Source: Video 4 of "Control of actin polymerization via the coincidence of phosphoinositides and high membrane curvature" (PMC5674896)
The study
The authors ask how membrane lipids (phosphoinositides) and membrane curvature control where and when actin is assembled, using purified components, frog egg extracts and cultured mammalian cells. Part of the work uses human RPE-1 retinal pigmented epithelial cells in which OCRL, a PI(4,5)P2 phosphatase mutated in Lowe syndrome, was knocked out by CRISPR-Cas9.

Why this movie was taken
It is a rescue control for the knockout. Both panels show OCRL knockout RPE-1 cells expressing the fluorescent F-actin probe F-tractin. Left: untreated knockout. Right: knockout expressing mouse OCRL tagged with mCherry (+mCh-OCRL). Only one channel is shown, apparently F-tractin in inverted grey scale (darker = more signal); the mCherry signal does not appear to be displayed. Live spinning-disk confocal at 37°C; each frame is a maximal projection of 4 planes 0.2 µm apart, every 2 s for 4 min. There is no printed clock. The scale bar length is not stated for the video (10 µm in the related figure).

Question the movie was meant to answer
How are F-actin structures arranged, and how do they change over time, in OCRL knockout cells without and with re-expressed OCRL?

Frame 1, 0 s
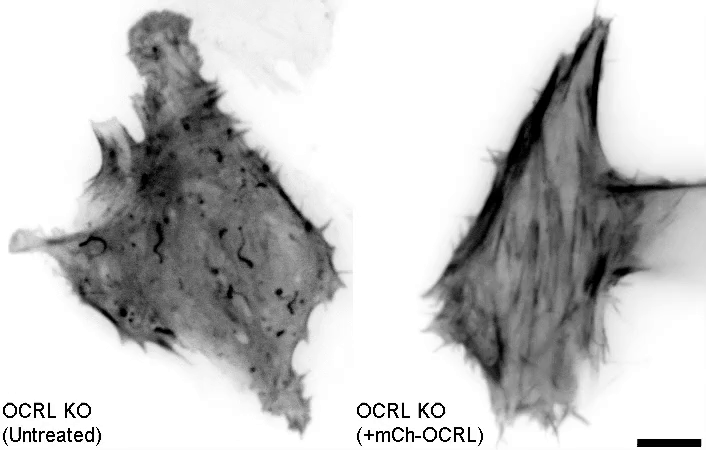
OCRL is a 5-phosphatase that strips PI(4,5)P2 from endocytic membranes as clathrin-coated vesicles pinch off and become endosomes. PI(4,5)P2 helps recruit and activate N-WASP, which switches on Arp2/3 to nucleate branched actin, so OCRL normally helps confine that assembly to a brief burst at the plasma membrane. In fibroblasts from Lowe syndrome patients, most comets grow from endocytic vesicles that fail to shed their clathrin coat and need N-WASP and Arp2/3. Those vesicles are thought to keep PI(4,5)P2, although a lipid probe showed it only inconsistently (PMC4358339). The movie tests whether restoring mouse OCRL removes such ectopic actin, with F-tractin reporting filaments only; neither the lipid nor the vesicles are labelled.

The untreated knockout cell has already built this kind of actin: dense F-actin spots are scattered across its body, along with curved or wavy tails, several about 5 µm long if the bar is 10 µm. Some taper along their length, as comets do when older filaments disassemble behind a nucleating end, but motion must confirm that. Its stress fibres are sparse, though spikes and some edge bundles remain.

The cell re-expressing OCRL instead holds its F-actin in parallel stress fibres, thick edge bundles and peripheral spikes, with no obvious comets. This fits rescue. Patient fibroblasts also lose stress fibres (PMC4358339), but between two single cells that difference could simply reflect spreading or contractility.

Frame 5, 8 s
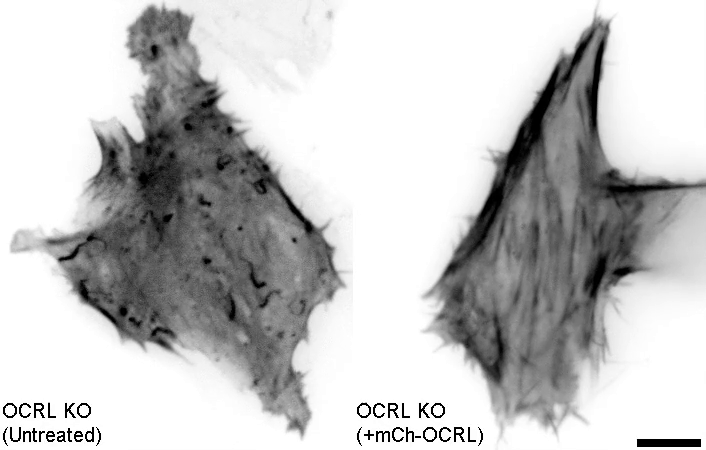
The untreated knockout cell is running true actin comets, which confirms by motion what the tapering suggested. Near its side extension, a looped tail gains dense F-actin only at its leading end, which advances about 4 µm in 8 s (roughly 0.5 µm/s if the bar is 10 µm), while the loop behind stays put and fades. A comet in the mid-body does the same. New filaments are therefore added at the head, probably by N-WASP and Arp2/3 on a vesicle, and the older network is left in place and disassembled, presumably with cofilin's help.

Assembly also starts and stops locally. A compact spot draws out into a tail within about 4 s, although a comet tilting into the imaged planes would look similar. Another wavy tail all but vanishes, so its filaments last only seconds once nucleation ceases. Near the edge, comets curl into small rings, suggesting off-centre pushing.

The cell with restored OCRL keeps its stress fibres essentially unchanged and forms no evident comets.

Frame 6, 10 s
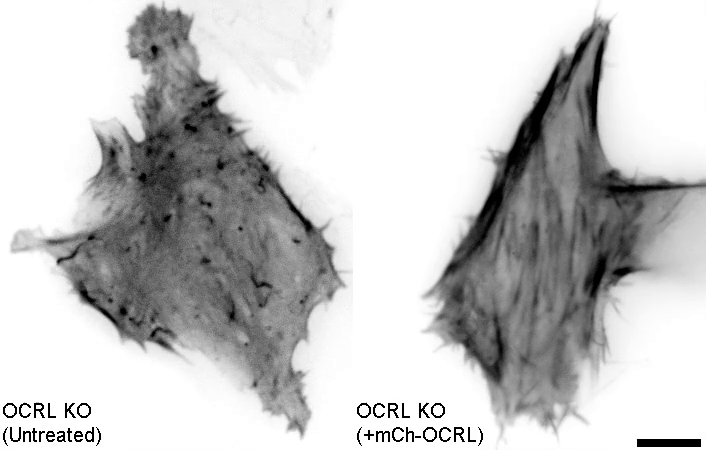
Actin assembly in the untreated knockout cell is switching on and off at each site independently, so comets in the same cytoplasm are at different stages. One mid-body comet keeps nucleating at its head, which turns sharply and advances about 1 µm in 2 s, matching the earlier speed. The tail behind it stays in place and traces the bend.

Two neighbours have stalled. Their heads hold position while their tails thin, one shrinking to little more than a dense spot. Disassembly has probably outpaced nucleation there, but the whole knockout cell pales in this frame, as in a small focus or signal dip, so the thinning is exaggerated. The curled tails near the edge also look weaker for the same reason.

Elsewhere a faint patch becomes a short curved tail, and a compact spot elongates, against that general paling. Local control of this kind would fit activators such as N-WASP gathering and dispersing on individual vesicles, perhaps as their lipids change, but neither is labelled.

The cell with restored OCRL is unchanged, with stable stress fibres and no evident comets.

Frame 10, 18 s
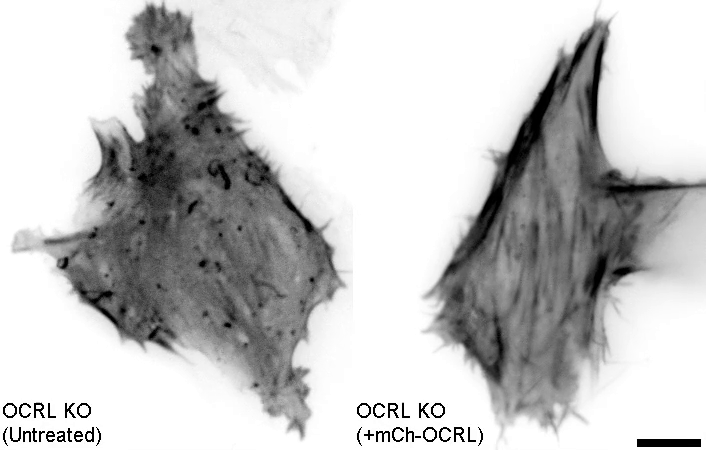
The untreated knockout cell is launching new comets while older ones run down, and one site fires again. Below its upper spiny edge, the compact spot is what remains of a small curled comet seen at 8 s. It changes little until 12 s, then sends out two comets. The thicker runs several micrometres by 18 s at about 0.5-1 µm/s if the bar is 10 µm, and the thinner curls beside it. Two vesicles could lie within one spot, or a site may rebuild nucleation before a lopsided network propels it. Next to it, a curled comet opens into a ring about 3 µm across, and a short, thick comet appears in the mid-body.

The mid-body comet that turned at 10 s keeps advancing until about 14-16 s, then stops. Its dense head disappears, leaving a thin, fading trail, as expected if nucleation ends before disassembly. The looped comet at the side extension loses its tail while its head coils tightly, so it is still assembling actin. Other spots grow denser without tails, perhaps because assembly there is symmetric or the comet points along the optical axis.

The cell with restored OCRL remains essentially unchanged.

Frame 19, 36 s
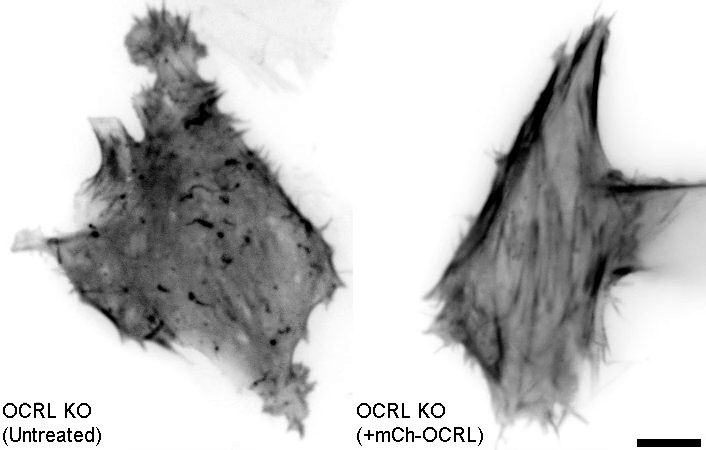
In the untreated knockout cell, one site can sustain actin assembly while its heading changes repeatedly. The thick comet below the upper spiny edge bends round by 22-24 s, making a U with its thinner companion, then drives a dense segment back across the cell at roughly 0.5 µm/s if the bar is 10 µm. By 36 s it has left a long, wavy, thinning trail, and most of the original U has gone. Filaments there therefore persist for only about 10-15 s, so fresh nucleation must keep renewing the head. The far end of the trail belongs to a second front, probably the companion, which runs the opposite way by 30-34 s.

The comet near the side extension escapes its coil by 24 s, reaches the extension's base by 28 s and turns back into the cell by 36 s, suggesting that curling is a reversible imbalance in pushing. The ring near the edge breaks up by 24 s, while a mid-body spot draws out into a new comet. A dense spot at the upper edge enlarges and merges with the bundles there.

The cell with restored OCRL keeps its stress fibres and shows no evident comets.

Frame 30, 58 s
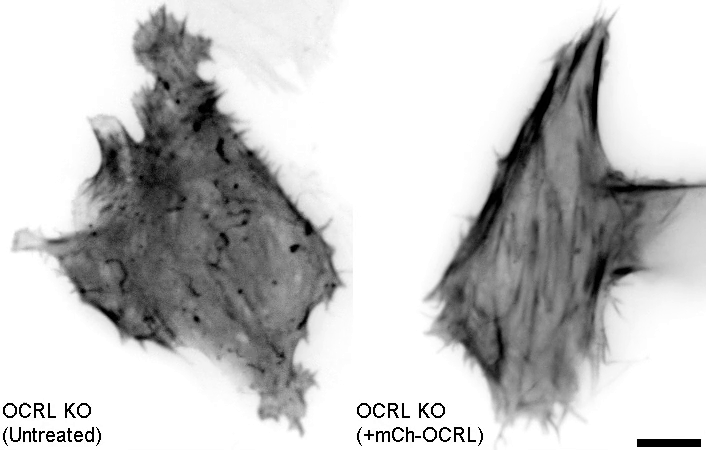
The untreated knockout cell keeps replacing spent comets with new ones, so ectopic assembly persists although individual bursts are short. One complete cycle plays out between the side extension and the mid-body. A small spot at 40 s becomes a short tail by 44 s, its dense head sweeps a curved path at about 0.5 µm/s (if the bar is 10 µm), and by 58 s only a thin, fading arc remains. Nucleation thus lasted roughly 10-15 s here. The steady one-way curvature suggests a lasting off-centre push.

Below the upper spiny edge, a compact spot present at 48-50 s launches a thick comet toward the tip, supporting the idea that nucleation builds up before motion. The mid-body comet first lengthens, then becomes a kinked tangle, though crossing neighbours may contribute. The long wavy trail is largely gone by 44-48 s. Continued endocytosis could supply fresh vesicles that retain PI(4,5)P2, but neither is labelled.

The cell with restored OCRL keeps its stress fibres and still shows no evident comets.

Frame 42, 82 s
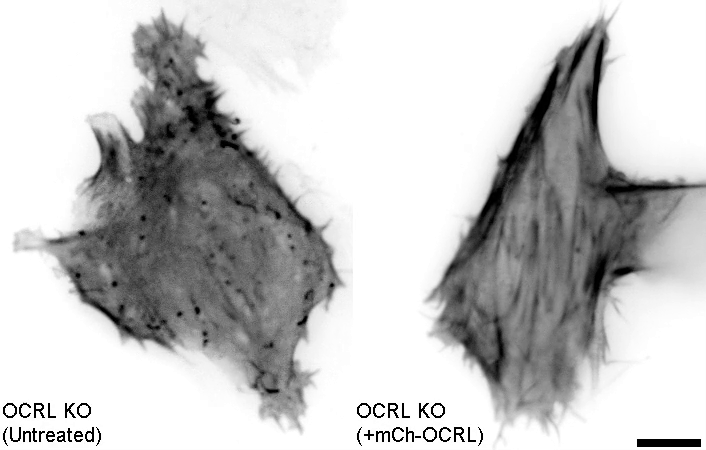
The untreated knockout cell keeps shifting actin assembly between sites, and spent comets give way to new ones within seconds. The thick comet below the upper spiny edge hooks over by 62 s and reaches the cortical bundle around 66 s, leaving a thinning trail. Nucleation continues around there, because dense spots and short comets line that edge by 78-82 s. One dense spot sits at the tip of a spike just beyond the cell margin. Comets in OCRL-deficient fibroblasts can push the membrane out into such processes (PMC4358339), though an ordinary filopodium is also possible.

In the mid-body, a short comet curls in on itself into a tight clump by 68-70 s, then draws out into a wavy tail toward the edge by 78-82 s. A separate spot already beside it at 62 s launches its own comet at about the same time. A coil that unwinds explains the clump most simply, though several clustered vesicles might look similar. Elsewhere many sites are now compact spots, while a curled comet forms at the lower projection.

The cell with restored OCRL keeps its stress fibres and still shows no evident comets.

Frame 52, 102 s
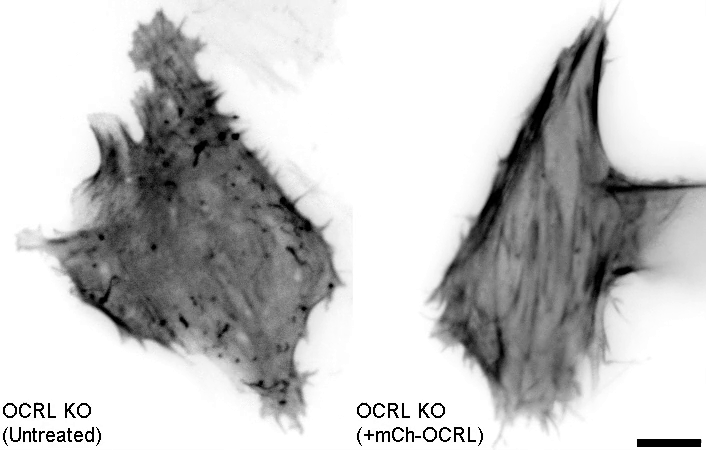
In the untreated knockout cell, a nucleation site breaks symmetry almost in full view. Near the lower edge below the side extension, a compact F-actin spot stays put from 82 to 88 s, curls by 92 s and closes into a ring by 96 s. It escapes from about 98 s, and by 102 s its dense head runs toward the edge at roughly 0.5 µm/s (if the bar is 10 µm) while the hooked trail thins. This supports a build-up of nucleation before motion and shows again that curling is reversible. The initial network probably surrounds the vesicle until one side yields.

Below the upper spiny edge, a thick comet loops at about 96 s, then heads inward by 102 s, so the cortex does not necessarily trap comets. Farther down that margin, wavy tails converge on the cortical bundle, which thickens by 92-98 s, then partly disperses.

The cell with restored OCRL keeps its stress fibres and shows no evident comets.

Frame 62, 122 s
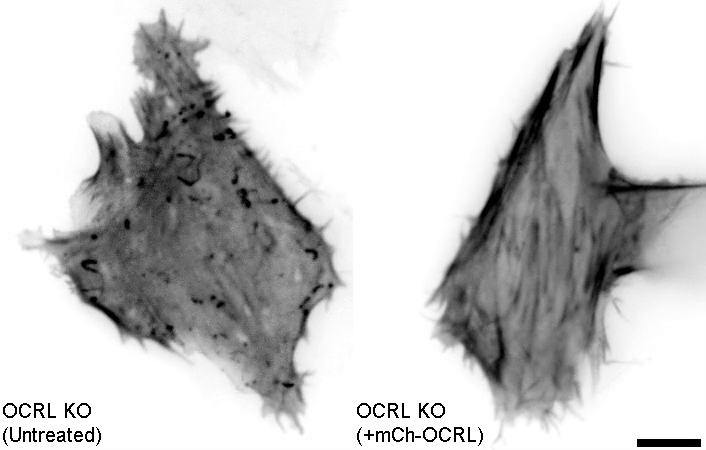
In the untreated knockout cell, a comet that reaches the cortex can apparently be turned back into the cytoplasm. The one running toward the lower edge at 102 s shortens and thickens there at 106-108 s. By 112 s a dense tail about 4-5 µm long (if the bar is 10 µm) projects inward; its head then swings sideways, and by 122 s the trail to the edge has faded, leaving a hook. The stiff cortical bundle may deflect the vesicle while nucleation continues, although a second comet could have started at the same spot.

Below the upper spiny edge, two comets draw one loop. The comet heading inward doubles back by 112 s, while another starts near its origin at about 108 s and descends beside it, so together they close a loop by 116 s. It opens and thins by 122 s as the two dense fronts leave separately. Nearer that margin, an angular tail breaks into dense clumps. In the lower body, wavy tails give way to rows of spots, perhaps from pulsed nucleation or several vesicles.

The cell with restored OCRL keeps its stress fibres and shows no evident comets; one small F-actin dot among the fibres grows no tail.

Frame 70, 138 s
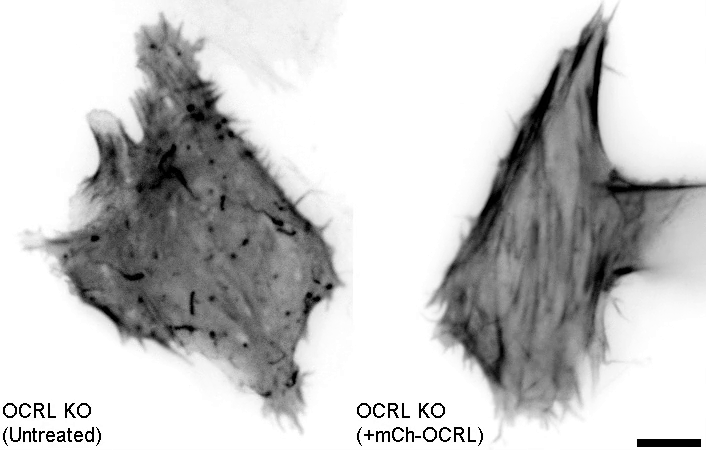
In the untreated knockout cell, one nucleation site can apparently keep working for tens of seconds. The hooked comet at the lower edge straightens by 128-130 s and drives inward about 8 µm by 138 s (roughly 0.5 µm/s if the bar is 10 µm), shedding its older tail. If it is the comet that escaped its ring at 98 s, its activators have stayed engaged for about 40 s, far longer than the filaments behind it.

The clumps near the opposite margin are sites of renewed assembly: one draws out in both directions by 130 s. Its denser front runs toward the cortex but is still about 4 µm short of it at 138 s, with a second short comet just ahead. In the lower body, a compact spot at 132 s extends into a straight comet by 136-138 s, perhaps because its pushing is balanced. Below the upper spiny edge, the two fronts that left the loop meet in a dense tangle by 128-130 s, and a third comet drives into it from the mid-body by 138 s.

The cell with restored OCRL keeps its stress fibres and shows no evident comets.

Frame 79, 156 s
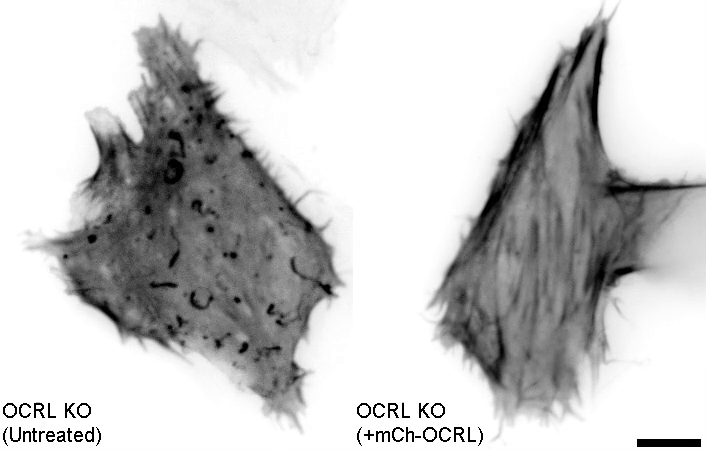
In the untreated knockout cell, a comet that seems to stop may only be turning tightly. The comet that drove in from the lower edge advances until about 144 s, and its front hooks aside by 146 s. At 148-150 s a compact spot sits about 2 µm beside the end of the fading tail, in line with that hook, and by 156 s it has built a new tail about 4 µm long (if the bar is 10 µm), parallel to the old one. If it is one site throughout, propulsion faltered for only 2-4 s, perhaps as the network behind the vesicle rearranged; a second site lighting up there would look similar.

The comet that ran straight at 138 s bends over by 144 s and nearly closes a ring by 156 s, so any balanced pushing was temporary. Below the upper spiny edge, the tangle separates: the comet that entered from the mid-body coils at its front into a thick ring by 148 s, while another front leaves toward the upper end. Another comet leaves the far cortical corner and hooks inward, while a mid-body spot launches a new comet at about 0.5 µm/s.

The cell with restored OCRL keeps its stress fibres and shows no evident comets.

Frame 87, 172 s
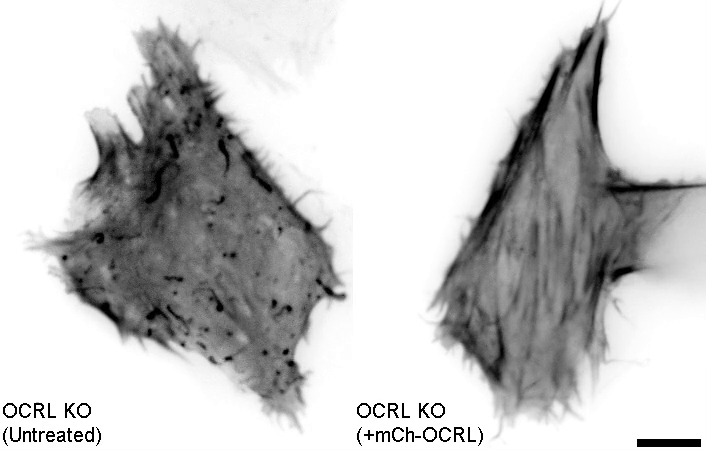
In the untreated knockout cell, a comet trapped in a tight circle can still break free, because its nucleating end outlasts the loop behind it. The thick ring below the upper spiny edge opens by 162 s, and from about 166 s its dense front drives inward, leaving the old ring fading. The near-ring in the lower body also opens and sends a dense head away by 170 s. The comet from the far cortical corner instead curls up and vanishes by about 170 s, as expected if nucleation ended.

Another comet runs along the opposite margin for about 6 µm (roughly 0.5 µm/s if the bar is 10 µm), so the cortex can guide comets as well as deflect them. At the far corner, dense F-actin extends a short process outward, perhaps because a comet is pushing the membrane. Meanwhile a pair of mid-body spots stays put, possibly with balanced assembly or tethered.

The cell with restored OCRL keeps its stress fibres and shows no evident comets.

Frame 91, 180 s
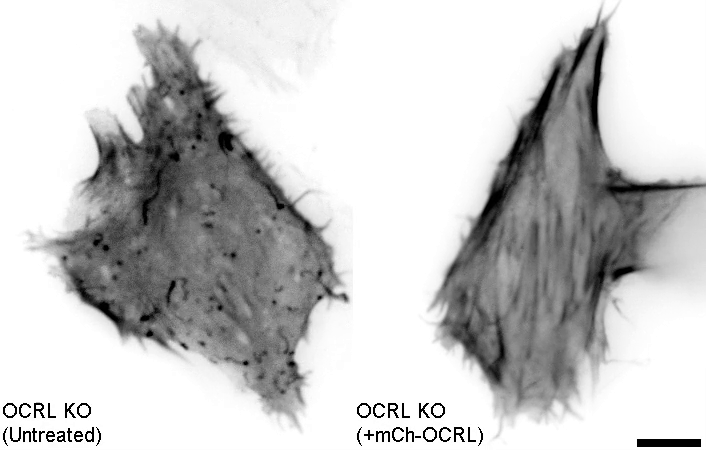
In the untreated knockout cell, comets that started at different times now end differently, which again points to control at each nucleation site. The comet that left the thick ring swings toward the cell's lower half and advances about 3-4 µm in 8 s (roughly 0.5 µm/s if the bar is 10 µm). Its front looks thinner at 180 s, but the whole knockout cell pales slightly in that frame, so this need not mean that nucleation is weakening. The comet running along the opposite margin continues until 178 s, then halts as a small dense spot beside the cortex.

Farther up that margin, another comet reaches the cortex by 176 s and curls into a dense hook as its straight tail disappears. Assembly thus outlasts the block to forward movement. In the lower body, one comet drives inward, while its neighbour shrinks to a compact spot. The far-corner process keeps a thinner actin core, and a short tail runs inward from its base by 176-178 s. The paired mid-body spots still hold position, although one is fading.

The cell with restored OCRL keeps its stress fibres and shows no evident comets.

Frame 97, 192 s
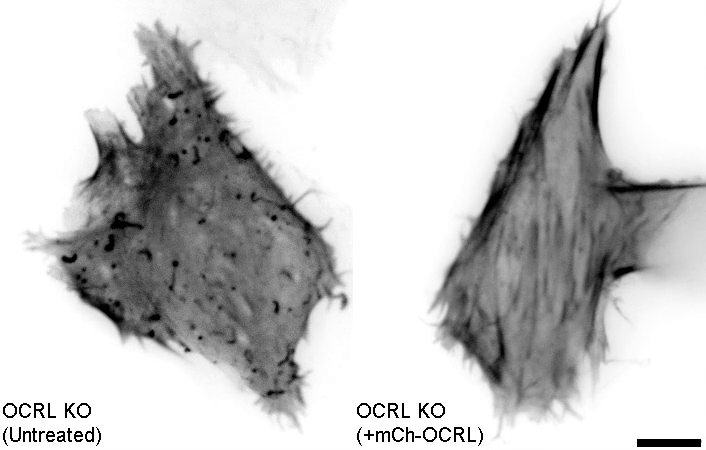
In the untreated knockout cell, two comets run into each other at the base of the side extension. The long-tailed comet keeps a dense head, turns sharply toward the extension at 182-184 s and drives about 2 µm that way by 186 s (if the bar is 10 µm), while its old wavy trail fades. A thinner comet that starts ahead of it at 182 s curves into its path, and the two meet by 188 s. One front then curls into a hook by 192 s; which comet it belongs to cannot be told. Beside them, a compact spot draws out into a thick comet.

The comet that had halted at the opposite margin restarts, leaving the cortex at 182-184 s and heading inward along a thinning trail, so contact with the cortex need not end assembly. The comet driving inward in the lower body does the reverse: by 188 s it stops as a round spot, holds position and loses its tail. Near the upper end, compact spots draw out into short comets.

The cell with restored OCRL keeps its stress fibres and shows no evident comets.

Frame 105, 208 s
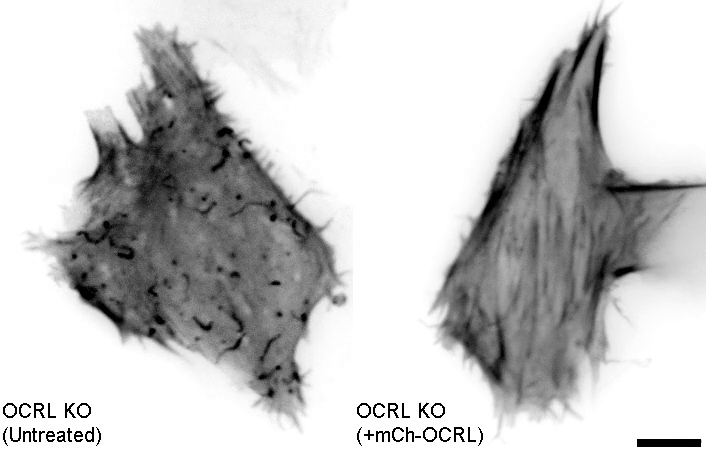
In the untreated knockout cell, comets that crowd together appear to keep separate nucleating ends. At the base of the side extension, a dense front leaves the crossing by 194 s while the hook stays put and fades. It overlaps the thick neighbour by 198 s, and the two resolve into separate dense tails by 202 s. One winds toward the extension; the other heads toward the mid-body and curls into a hook by 208 s. Two vesicles passing close together is the simplest reading, though one site splitting in two could look similar.

Nearby, a short hook draws out into a wavy comet that travels toward the lower edge at roughly 0.5 µm/s (if the bar is 10 µm), then shortens into a compact clump by 208 s. The round mid-body spot fades after about 202 s without rebuilding a tail, so not every stalled site restarts. New comets keep the total up: several elongate in the lower body from 198 s, and a thick one below the upper spiny edge turns inward by 206 s.

The cell with restored OCRL keeps its stress fibres and shows no evident comets.

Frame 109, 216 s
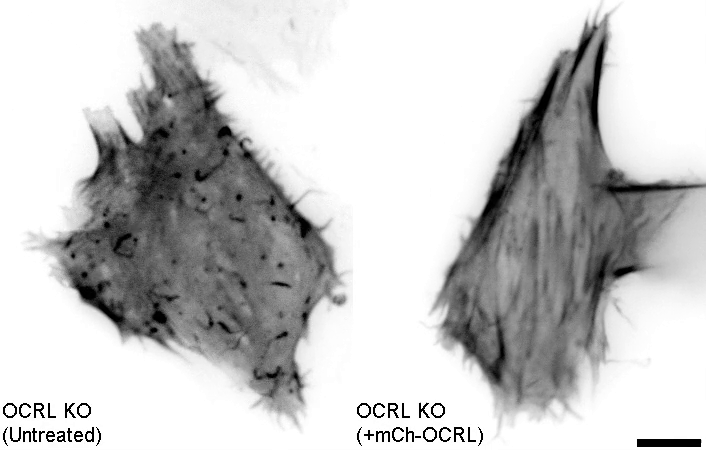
In the untreated knockout cell, one site accumulates actin without moving while its neighbour sets off. A separate spot near the lower edge, beside the path of the clumped comet, stays in place yet swells from about 206 s into a round mass roughly 2 µm wide by 212 s (if the bar is 10 µm). Another dense mass grows at the cortical bundle nearby. Nucleation probably continues on all sides of a vesicle there, or on several gathered together, although a tight coil or a comet pointing along the optical axis would look similar.

The clumped comet itself restarts: from 210 s it draws out a new tail toward the mid-body. The hooked comet at the base of the side extension turns twice and nearly closes an angular loop by 216 s. The thick comet below the upper spiny edge drives inward at roughly 0.5 µm/s until about 214 s, then hooks as its tail thins. In the lower body, one long comet turns back from the edge and heads inward, while its hooked neighbour fades.

The cell with restored OCRL keeps its stress fibres and shows no evident comets.

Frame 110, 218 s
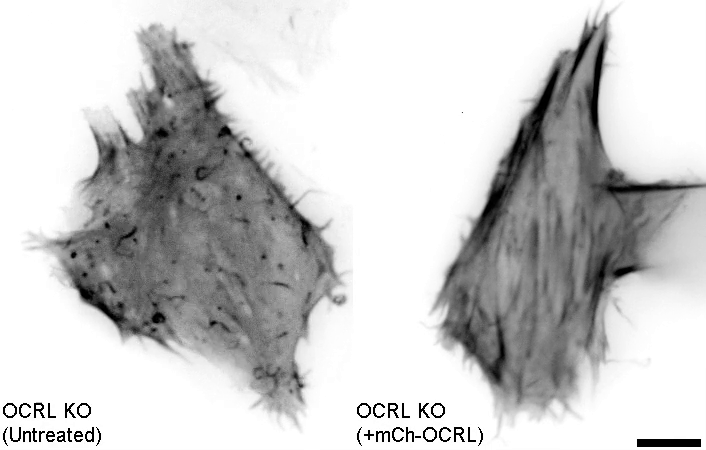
In the untreated knockout cell, a nucleating end can leave its own loop within one frame. The comet at the base of the side extension does not complete its angular loop; its dense head has moved past the gap and is heading away, about 1 µm in 2 s (if the bar is 10 µm). Below the upper spiny edge, the hooked comet does the opposite and curls into a C.

The whole knockout cell pales in this frame while the restored cell does not, so the shared thinning of spots and tails is probably a brief focus or signal dip, not disassembly. The paling reveals a lighter, off-centre core in the round mass near the lower edge, which fits actin built around something, such as a vesicle, or a tightly curled comet. A short curved tail appears beside the neighbouring cortical mass, perhaps a comet leaving. At the opposite margin, a dense cortical patch draws out along the edge.

The cell with restored OCRL keeps its stress fibres and shows no evident comets.

